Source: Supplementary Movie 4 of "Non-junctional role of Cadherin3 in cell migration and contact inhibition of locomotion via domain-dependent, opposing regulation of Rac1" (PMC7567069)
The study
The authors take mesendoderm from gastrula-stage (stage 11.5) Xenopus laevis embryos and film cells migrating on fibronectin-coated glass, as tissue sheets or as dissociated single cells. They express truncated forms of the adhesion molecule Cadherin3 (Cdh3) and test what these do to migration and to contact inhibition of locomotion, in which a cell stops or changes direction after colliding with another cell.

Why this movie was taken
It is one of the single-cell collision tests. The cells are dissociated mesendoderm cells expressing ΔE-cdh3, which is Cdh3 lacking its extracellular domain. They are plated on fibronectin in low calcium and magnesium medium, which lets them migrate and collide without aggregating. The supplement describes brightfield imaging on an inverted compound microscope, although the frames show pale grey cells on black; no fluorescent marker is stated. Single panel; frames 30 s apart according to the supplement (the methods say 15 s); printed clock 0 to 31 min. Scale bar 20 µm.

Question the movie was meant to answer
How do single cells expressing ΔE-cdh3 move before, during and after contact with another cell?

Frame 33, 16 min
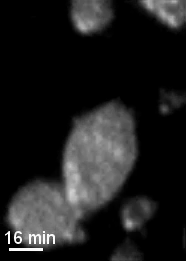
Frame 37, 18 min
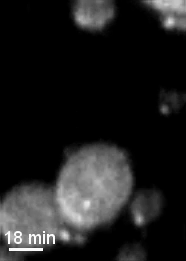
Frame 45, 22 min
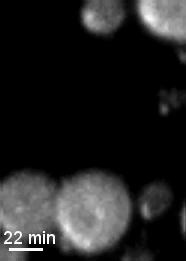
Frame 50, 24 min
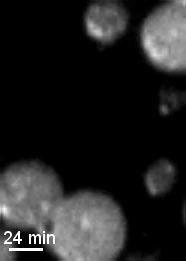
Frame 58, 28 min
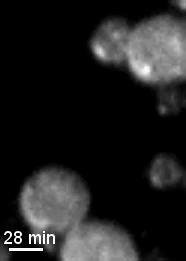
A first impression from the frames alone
The neighbour behaves like an elastically anchored ball, displaced around an arc and returned to its starting place. SEEN: Estimated from the contact sheets, the neighbour's centre moves roughly 20 µm and ends within about 1-2 µm of its start. While the pair touch and the migrating cell is nearly round (about frames 37-58), the distance between centres stays near 40 µm, close to the sum of the two radii. The neighbour lies near the point of that contact circle closest to its starting place, both when it moves back past the migrating cell and during the abrupt return at about 28 min. At about frame 60 it slightly overshoots its starting place toward the departing cell, then settles back. INFERENCE: One anchored, compliant cell pushed sideways by a passing body would account for the retreat, the counter-movement and the return without the neighbour crawling. Note 7 ruled out a forward push, but not this rotating sideways push. The overshoot would be the only part needing adhesion. If so, the neighbour's counter-movement is not evidence of repolarisation, and its anchor stretched by about 20 µm without failing.

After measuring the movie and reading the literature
One bumped cell returns to its starting place
In one filmed collision, a round cell was shifted about 18 µm aside by a passing cell and came back within four minutes to within 1 µm of where it began; an elastic attachment would explain this, but no attachment was seen to hold it and an active return is not excluded.

What is not shown comes first. No film here can measure traction or adhesion, and a visible, unchanged anchor was looked for and not found: the neighbour's foot lies at lower right until about frame 38, while its final tail is at lower left. The elastic-ball mechanism is therefore inferred, from one event.

What is seen is clear. As a ΔE-cdh3 cell squeezes past, a round neighbour is shifted 16-20 µm through most of the contact, then ends 0.4-0.9 µm from where it began; debris does not move comparably. Centres stay about 40 µm apart while the cells touch.

Contact geometry plus a return tendency describes the path. A neighbour sitting as near its start as the other cell permits leaves 5.2 µm error. Staying put leaves 15.9, pushing without a spring 15.6, adhesive following without an anchor 13.4. A floating anchor lands 4 µm from the start. The comparison is uneven, since the return model is told the start and the others accumulate error, and no held-out fit was run. Damping is needed, shown by a 6-12 degree lag, and adding sticky contact fits about equally well (3.9 against 3.6 µm).

Other measurements are mixed. The neighbour's net 14 µm counter-movement favours a restoring tendency, but its frame-by-frame motion in x follows the migrating cell (r 0.69). Only 3 of 5 return steps aim nearer the start than the departing cell. The 3 µm overshoot and a grey bridge suggest brief adhesion. Texture suggests that the two cells turn oppositely, but one direct check disagrees.

Passive recoil is the best single account, about 50%. Active return onto the old footprint would give the same path, and thin lamellae are clipped to black, so it keeps about 30%.

It does not generalise: 1 of 3 visibly displaced partners returned, and none of five other movies shows the event. The two that failed to return are imperfect controls: one was still in contact, the other began moving early.

The paper scores the approaching cell. Its Fig. 2B pictures this very collision, neighbour shifted then back, but tracks only the migrating cell. The nearest papers opened model walk-past and shoving, without a partner that returns in the passages read. The useful caution is modest: a struck cell's movement in such assays is not by itself evidence of repolarisation.

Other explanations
1. Active crawl back or re-spreading onto its own footprint, about 30%. For: processes change place. Against: no protrusion visible ahead of the return, but the background is clipped to black, hiding thin lamellae. Not excluded.
2. Pull by the departing cell through adhesion, about 10% as main cause. For: grey bridge at frames 57-60, overshoot toward it, shared jump at frames 56-57, 2 of 5 return steps aimed at it, sticky spring model fits almost as well. Against: without an anchor the sticky model ends at (-5, +17.5) µm at frame 60; observed (+0.9, +3.2). Probably a minor contributor.
3. Push from a body entering at lower left, about 5%; it is mostly out of frame, untestable.
4. Rigid rotating doublet, about 3%. For: pair axis turns 65 deg, neighbour about 50. Against: the migrating cell's texture turns the other way, tentatively.
5. Drift, missing frame or fit artefact for the overall excursion, about 2%. Debris stays put and the free-radius fit shows the same excursion. A dropped frame at 56-57 could inflate the return speed.

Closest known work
Nearest opened: PMC5161303 (passages read), a model of colliding cells with walk-past outcomes. Same: cells pass after contact, with pair rotation. Differs: both cells motile and repolarising; no displaced resting partner that returns.
PMC5847236 (passages read): agent models in which cells shove residents aside. Same: passive displacement. Differs: no return in the passages read.
Not opened, abstracts only: PMC5988567 (adhesions disassembled at neural crest contacts); PMC4398973 (force build-up and repulsion between hemocytes); PMC5702049 (basal tethering of mitotic cells).
What is left as new: one measured case of a struck cell displaced and returned in a collision assay. Elastic hold of adherent cells is established knowledge.

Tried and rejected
Free-radius fits during contact (neighbour radius fell to 29 px; replaced by fixed radii). Intensity tracking of the small cell (captured by the migrating cell; replaced). Pivot at fixed length about one foot: distance varies by 12-19 µm over sampled frames, rejected. Coarse rotation measure unreliable at frames 33-37. Counter-rotation after frame 57 rests on correlations mostly of 0.5-0.75 and is not claimed. My earlier statement that all return steps at frames 54-57 aim nearer the start was wrong and is withdrawn.

